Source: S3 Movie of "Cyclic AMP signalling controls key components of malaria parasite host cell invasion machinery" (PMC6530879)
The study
The authors grow asexual blood stages of the malaria parasite Plasmodium falciparum in human red blood cells. They use rapamycin-induced DiCre recombinase to remove the gene for adenylyl cyclase beta (ACβ, which makes cyclic AMP) or for the catalytic subunit of protein kinase A, and ask which steps of the blood-stage cycle depend on them.

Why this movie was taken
It is the vehicle (DMSO) control for the ACβ line, ACβ-HA:loxP, in which the gene is tagged and floxed but not excised. Schizonts (the mature stage, containing many daughter parasites called merozoites) were purified and mixed with uninfected red blood cells. Single panel, differential interference contrast, with no fluorescent marker; grey levels show relief, not a reporter. The methods give one image every 150 ms for at least 8 min; the file probably shows only some of these. The printed clock runs from 0:03:20 to 0:11:19, read here as h:mm:ss (the format is not stated). Scale bar 5 µm.

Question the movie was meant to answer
When ACβ is intact, what do the parasites and the red blood cells around them do over these minutes, and how do they interact?

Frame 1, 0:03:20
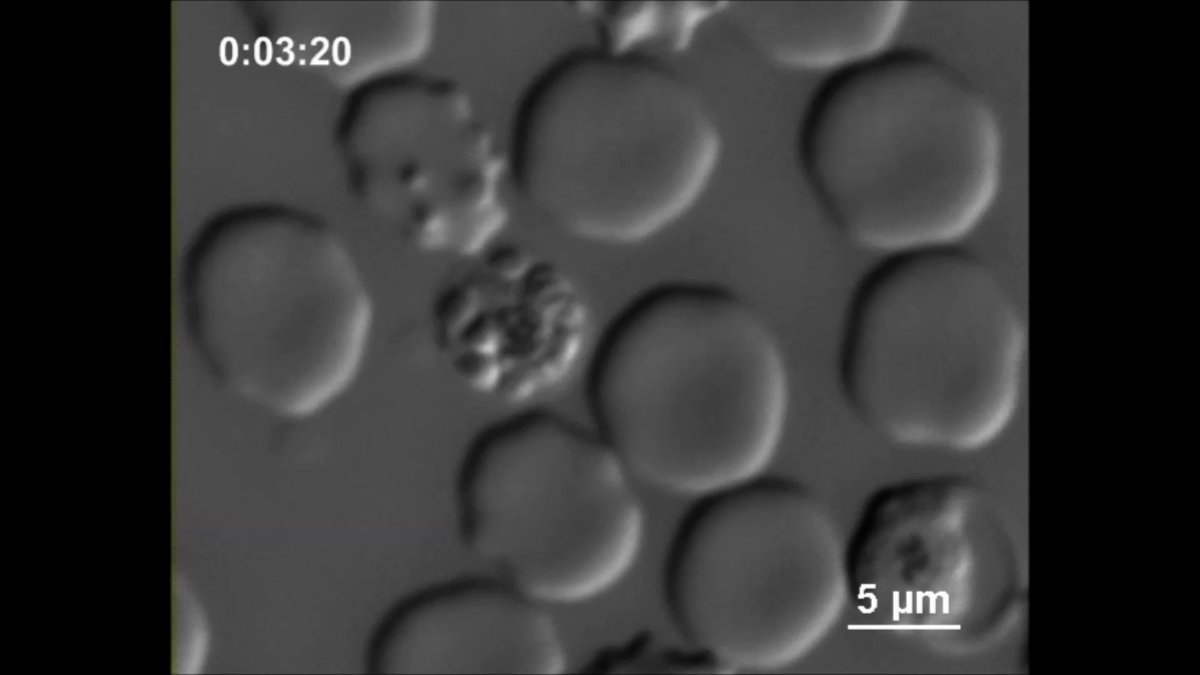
Mature *Plasmodium falciparum* schizonts sit here among uninfected red blood cells, each schizont packing daughter merozoites inside a parasitophorous vacuole within its host cell. From other work, cGMP and its kinase PKG trigger egress: the vacuole membrane ruptures, then the host membrane. A freed merozoite must then grip a new red cell, deform it, turn its apical end to the surface, form a tight junction and drive itself inside with an actomyosin motor, usually within a minute or so. Cyclic AMP from ACβ activates PKA, which phosphorylates parasite proteins including the tail of the adhesin AMA1. With ACβ intact, this control shows which of these steps the normal parasite completes.

At 0:03:20 the central schizont has finished dividing. Its merozoites stand out as separate bumps around a dark core, probably haemozoin in the residual body, and they remain clustered, so they have not dispersed. I cannot resolve whether the vacuole membrane is still intact. A second infected cell beside the scale bar holds a compact, pigmented parasite set to one side of its host. Most neighbouring red cells are smooth, but the one touching the schizont is crenated. That could reflect earlier merozoite contact or unrelated stress, so it cannot yet count as evidence of invasion.

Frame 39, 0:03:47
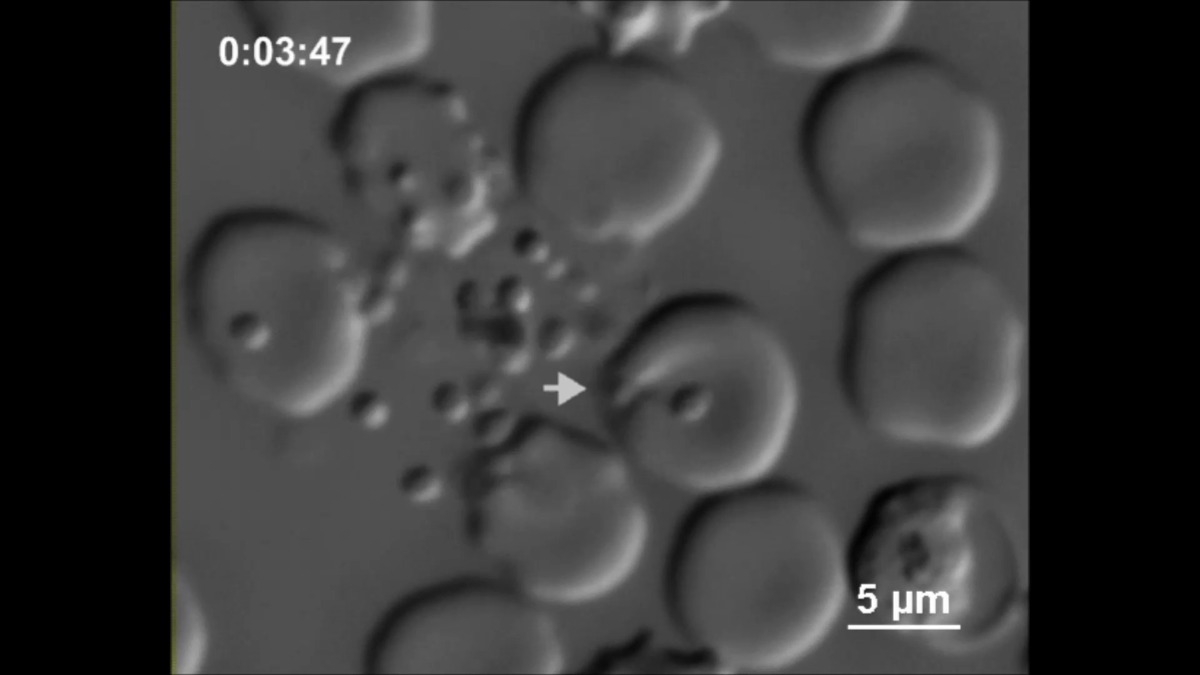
The schizont has ruptured and its merozoites are already working on new hosts. Up to 0:03:28 they stayed in a rosette around the pigment, becoming more distinct, perhaps as the confining membranes loosened. By 0:03:34 they had scattered, so release took no more than about six seconds. That abruptness suits sudden failure of the host membrane, with proteases and cytoskeletal breakdown preparing it in other work. The dark haemozoin stays behind as waste.

Merozoites cannot swim, so release and diffusion probably carry them to nearby cells. The red cell at the arrow shows a small dent by 0:03:34–0:03:37 and a deep groove running in from its rim by 0:03:47, with a merozoite on its face. The smaller cell below it is also puckering. Such deformation probably reflects adhesin binding plus the parasite's actomyosin motor; no entry is visible yet. The crenated cell was misshapen before this egress, so these merozoites did not cause it.

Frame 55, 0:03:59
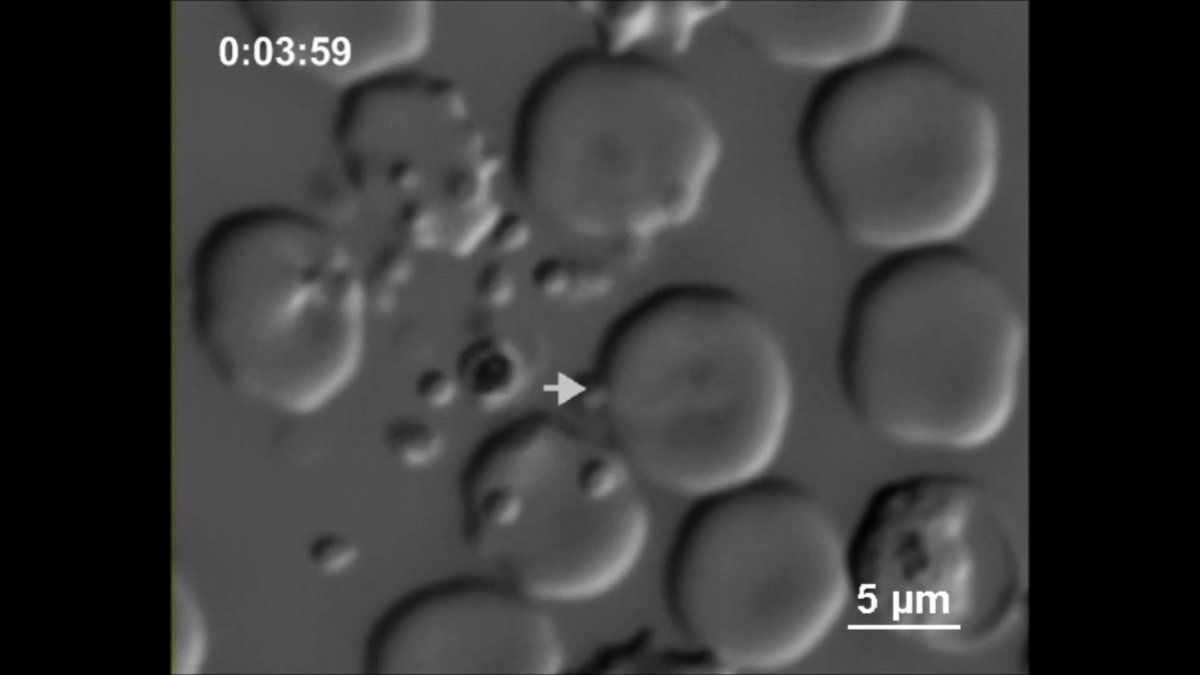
The merozoites' hold on the arrowed red cell has moved past its violent phase. The deep groove lasts until about 0:03:49, is gone by 0:03:52, and the host rounds up again, its spectrin-supported membrane springing back once the pull eases. A small body, probably a merozoite, remains at the rim beside the arrow, still at the surface at 0:03:59. In other work, a brief calm follows deformation while the apical end engages and the AMA1–RON tight junction forms; that may be happening here, but the junction is invisible and I see no clear entry. The merozoite on this cell's face slides to the far edge by 0:03:53, drifts back over the face and blurs out of view by 0:03:59, so it may never have been firmly attached.

Other hosts are at different stages. The smaller cell below smooths out with two merozoites over it. The left cell's margin, puckered since about 0:03:50 beside the crowd of merozoites, folds sharply by 0:03:58, and the upper cell puckers from about 0:03:54. Distant red cells stay smooth, favouring local contact over a general effect of egress.

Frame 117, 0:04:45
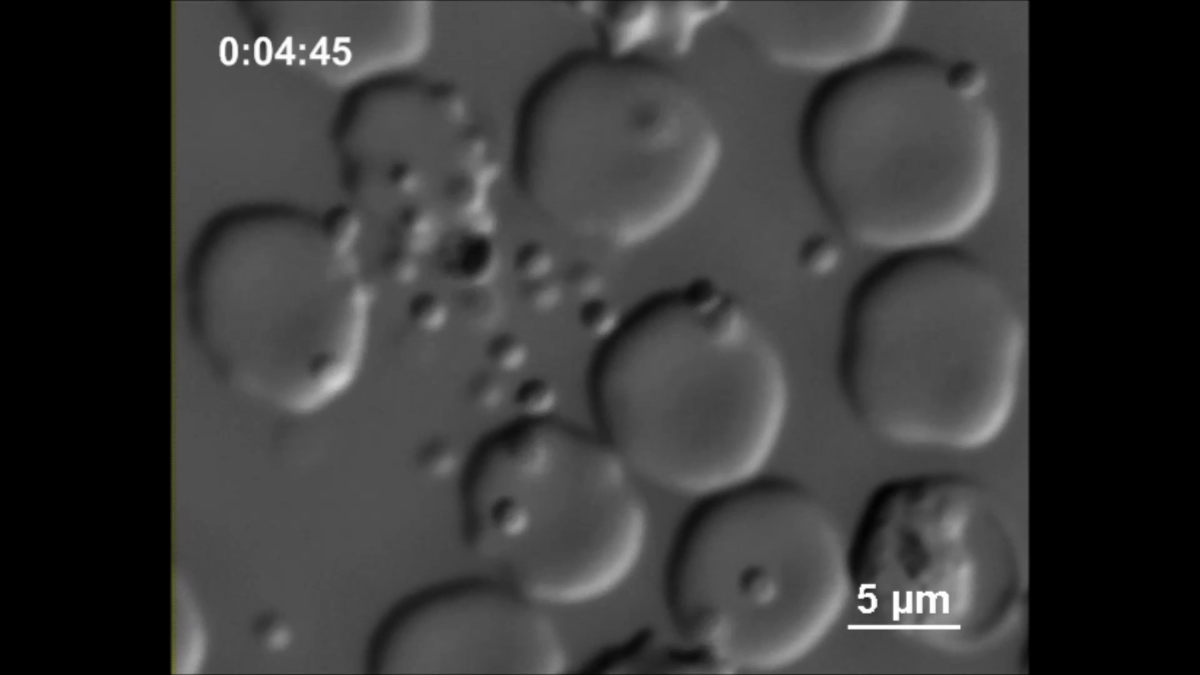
The arrowed red cell may have been invaded, but the evidence is evenly balanced. The small body at its rim shrinks by about 0:04:07 and is no longer distinct at the arrow by 0:04:12, a tempo that fits motor-driven entry in other work. A merozoite is then plainly outside just below the arrow at 0:04:13 and in the cleft between the two hosts at 0:04:15, so the attacker could equally have let go. No parasite is resolved inside, and the host stays rounded and uncrenated.

The left cell is the most persistently attacked. Its margin folds again at about 0:04:15–0:04:18 and stays indented to about 0:04:27, with a merozoite at the same part of the rim from about 0:04:02. By 0:04:40 that merozoite has slid along the rim and the fold has relaxed. Repeated waves of pulling over some 40 seconds point to strong adhesion, yet I see no entry. The upper cell smooths by about 0:04:14, although a shallow dent crosses it at 0:04:43–0:04:46 as a body passes.

One merozoite keeps its place on the smaller lower cell from 0:04:16, wobbling slightly as if tethered. Other merozoites reach more distant red cells, mostly without deforming them. The inert haemozoin also shifts several micrometres by 0:04:07, so passive transport, probably by local flow, could carry merozoites that far without motility.

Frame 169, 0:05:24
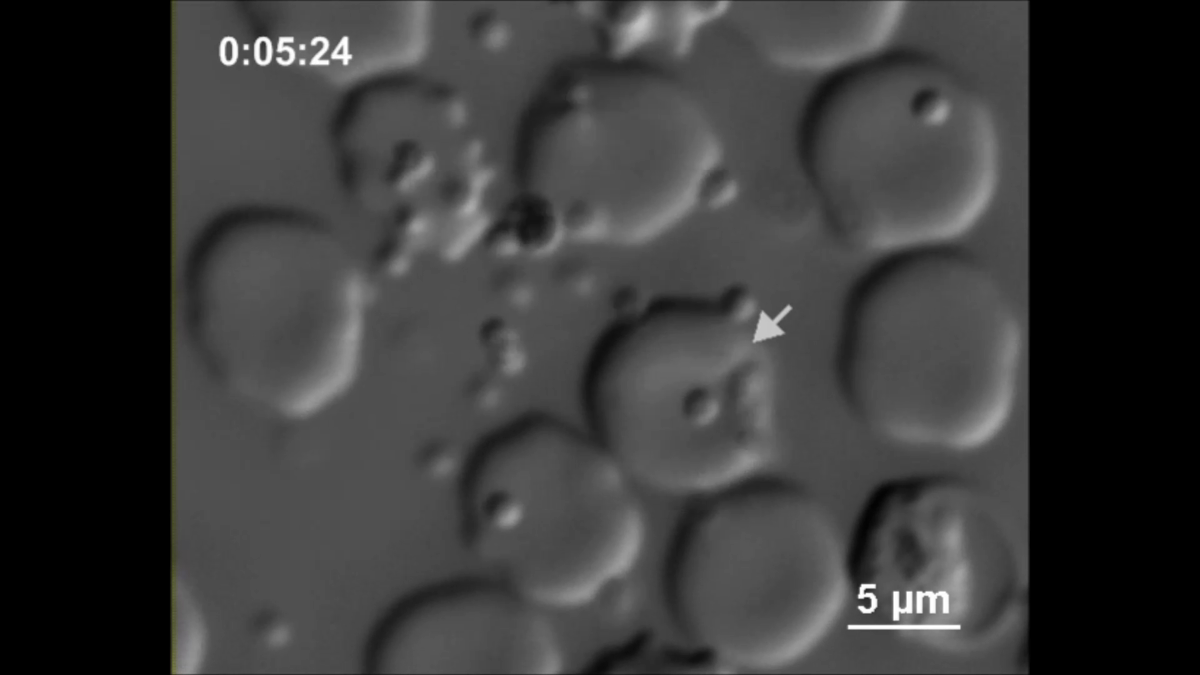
The arrowed red cell is being worked on again, about two minutes after egress, so late-arriving merozoites are still competent to grip. Two merozoites sit at its upper rim until 0:05:04. By 0:05:12 one lies at the arrow, less distinct and apparently elongated, while the other stays outside. By 0:05:24 the adjoining margin has buckled inward and its surface is rough, with another merozoite on the face.

Because the distortion is strongest beside the merozoites, adhesin- and motor-driven gripping, perhaps a second invasion attempt, is the simpler reading. Early echinocytosis, the crenation that often follows attack in other work, is also plausible, but it would depend on an earlier invasion that I could not establish. Entry is not resolved here.

The upper cell is being gripped at the same time. A merozoite arrives at its rim by about 0:05:11, wrinkles the surface at 0:05:13 and draws out a fold at 0:05:20–0:05:24. Elsewhere contact does little. The merozoite on the smaller lower cell has stayed for over a minute, and another sits on the far upper cell since about 0:04:57, with neither visibly entering. New contacts on the left cell, and those on the cell beside the pigmented parasite, were lost within seconds. Whether a host is deformed therefore probably depends on the individual merozoite's engagement, not on contact alone.

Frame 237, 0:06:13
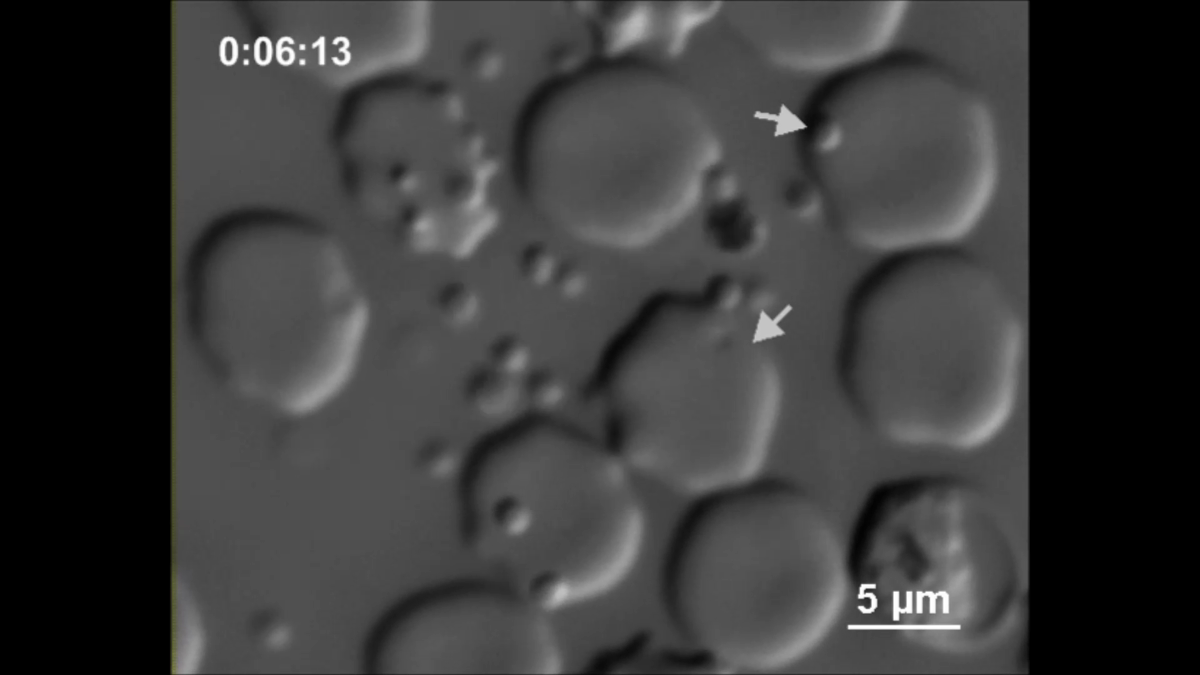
A merozoite has probably entered the arrowed red cell, and the host is now starting to crenate. The buckling lasts until about 0:05:33, then the cell rounds up by 0:05:41 with one distinct merozoite just inside its rim at the arrow. That merozoite stays put while its relief fades over about 20 seconds, leaving only a faint trace by 0:06:13, as expected if the actomyosin motor is drawing it beneath the host membrane. The host outline then turns angular from about 0:06:04. In other work, such echinocytosis starts on average 31–38 seconds after entry and is best explained by rhoptry discharge into the host membrane (PMC4344246). The onset here is somewhat quicker. The clear order makes the buckling at 0:05:24 a prelude to entry.

The upper cell's fold ends differently. It is drawn out again at about 0:05:31, then the merozoite is back outside the rim by 0:05:38 and the surface is smooth, so strong gripping need not lead to entry.

The newly arrowed far cell's merozoite sits still until about 0:05:52, then crosses several micrometres of its host's surface to the rim by 0:06:06, without obvious host deformation on the way. The haemozoin drifts the opposite way, so surface gliding is plausible, though rolling remains possible. The smaller lower cell's long-attached merozoite still has not visibly entered.

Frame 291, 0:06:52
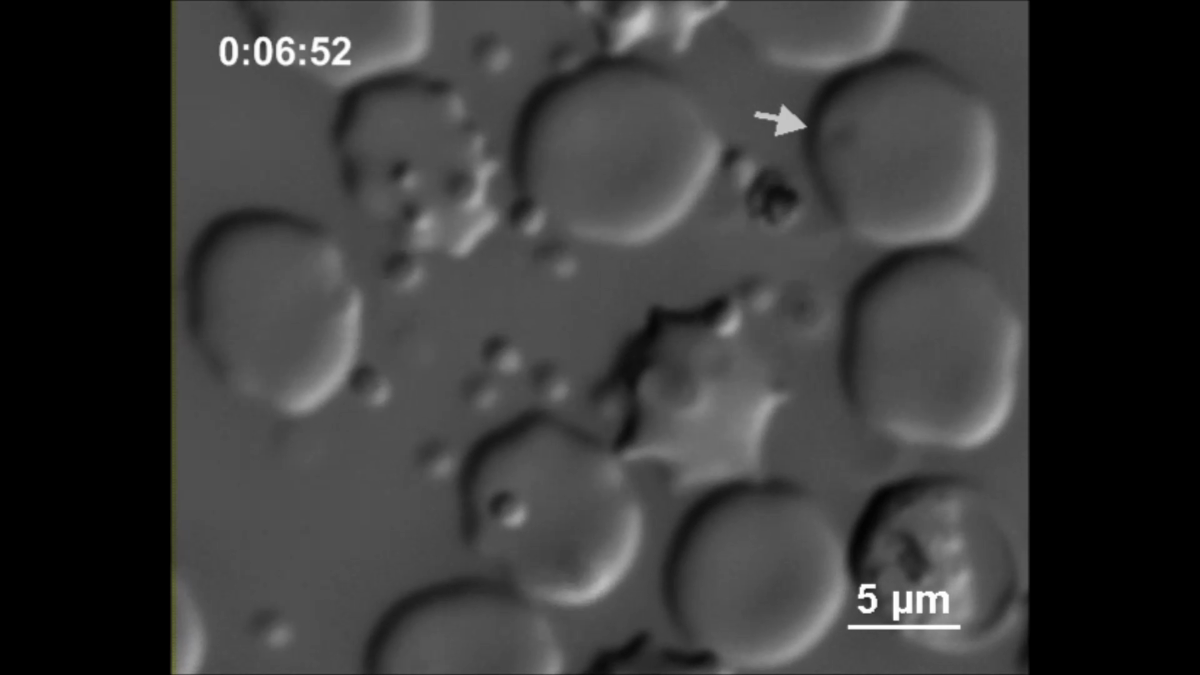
A second merozoite has probably entered its host, while the first invaded cell becomes a full echinocyte. On the far arrowed cell, the merozoite stops travelling and stays just inside the rim. Its relief shrinks from about 0:06:19, is a faint ring at 0:06:26 and only a weak mark by 0:06:34. Fading in one place over about 20 seconds fits motor-driven entry; a faint mark at the same site makes detachment less likely, though focus could contribute. This host barely deformed beforehand and is not crenated yet, so strong buckling does not seem to be required for entry.

The first host's margin goes from angular to concave between spikes by 0:06:34, and the spikes sharpen by 0:06:52. Parasite lipids or proteins inserted into the membrane could unbalance its two leaflets and drive this. Calcium entry is a weaker candidate, since chelating calcium inside red cells did not stop echinocytosis in other work (PMC4344246). Nearby uninvaded cells stay smooth, which argues against a medium-wide stress.

On the smaller lower cell, one merozoite stays outside without entering, while another shifts between face and rim and becomes indistinct at the rim by 0:06:52, suggesting weak attachment.

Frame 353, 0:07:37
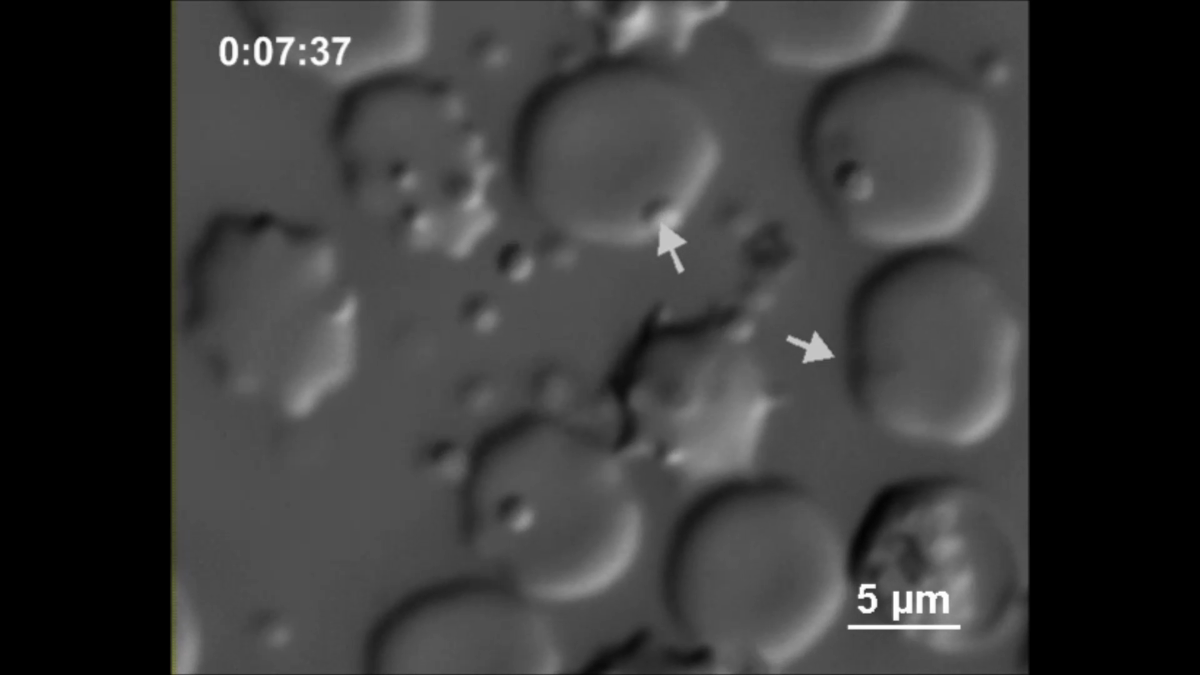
Merozoites are still invading more than three and a half minutes after egress, and the newly arrowed cell on the far side of the echinocyte is probably a third host. A merozoite reaches its rim at 0:07:00 and dents it at 0:07:03–0:07:06. It rests outside until about 0:07:15, then sinks into the margin from 0:07:18. The margin stays indented to about 0:07:31, and by 0:07:37 the rim has rounded up with only a faint trace left. Grip, rest and entry in that order match invasion in other work.

The upper cell's merozoite buckles the rim at 0:06:58–0:07:01, travels along it with the distortion, and settles by about 0:07:20. Its relief weakens, then returns by 0:07:37. Entry there is unresolved, and fading alone is weak evidence, since tilt or focus can mimic it.

The left cell crenates from about 0:07:20. A merozoite tapped and dented its rim at 0:06:52–0:06:57 and was outside again at 0:07:00 before it left, so brief contact may have been the trigger. Other work shows that merozoites can discharge rhoptries and cause crenation without entering (PMC4344246). Unseen entry during the much earlier folding is less likely, but not excluded.

The second host remains smooth about a minute after probable entry, while another merozoite travels from its rim onto its face. The smaller lower cell's long-attached merozoite stays outside, and its companion leaves by about 0:07:06.

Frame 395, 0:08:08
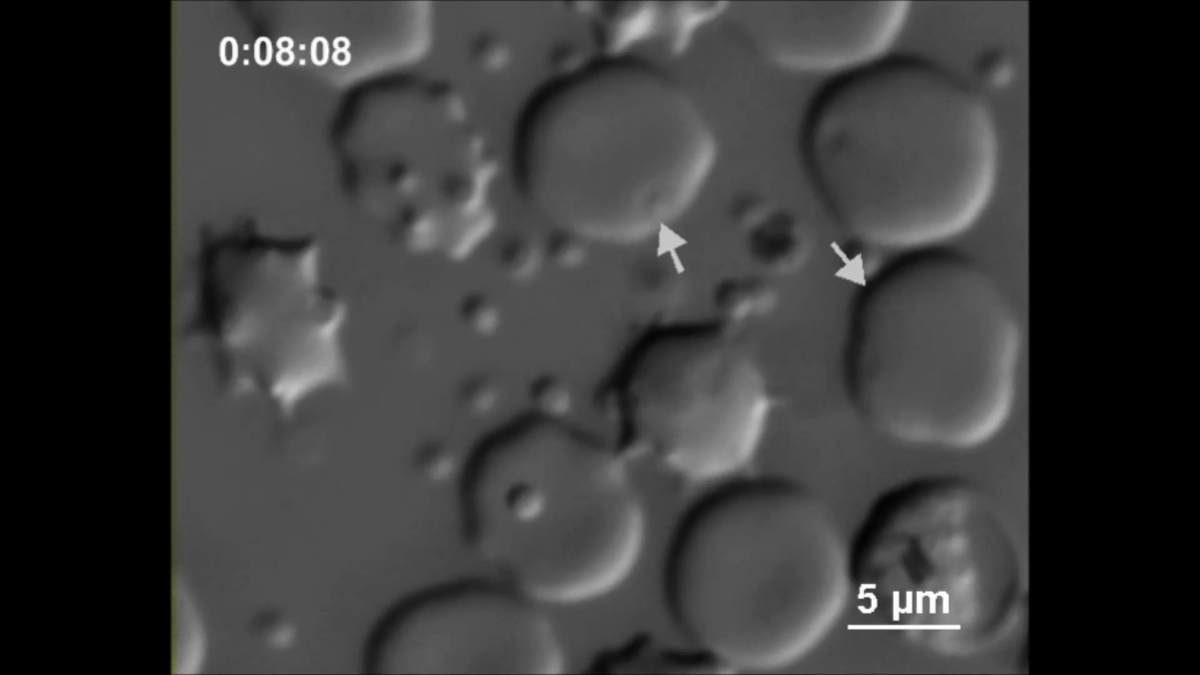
The upper cell has probably become the fourth invaded host, which settles what I left open. Its merozoite holds one place at the rim while its relief shrinks from 0:07:43, leaving a small faint ring just inside by 0:08:08, as expected if the motor is drawing it beneath the membrane. Tilt or focus could still contribute.

The second host now separates an internal parasite from a passing one. Its faint mark stays put while the surface merozoite crosses the face within about ten seconds and leaves by 0:07:52. A merozoite, probably the same one, then lodges between this cell and the third host, where the arrow now points. Weak, reversible adhesion would allow such sampling; gliding and drift are both possible.

The left cell sharpens into a spiky, contracted echinocyte by 0:07:52, whereas the first host's spikes shorten and its body rounds, perhaps through further volume or membrane loss. The three later probable hosts remain uncrenated, so echinocytosis is delayed or variable. The smaller lower cell's merozoite keeps its full relief, still outside.

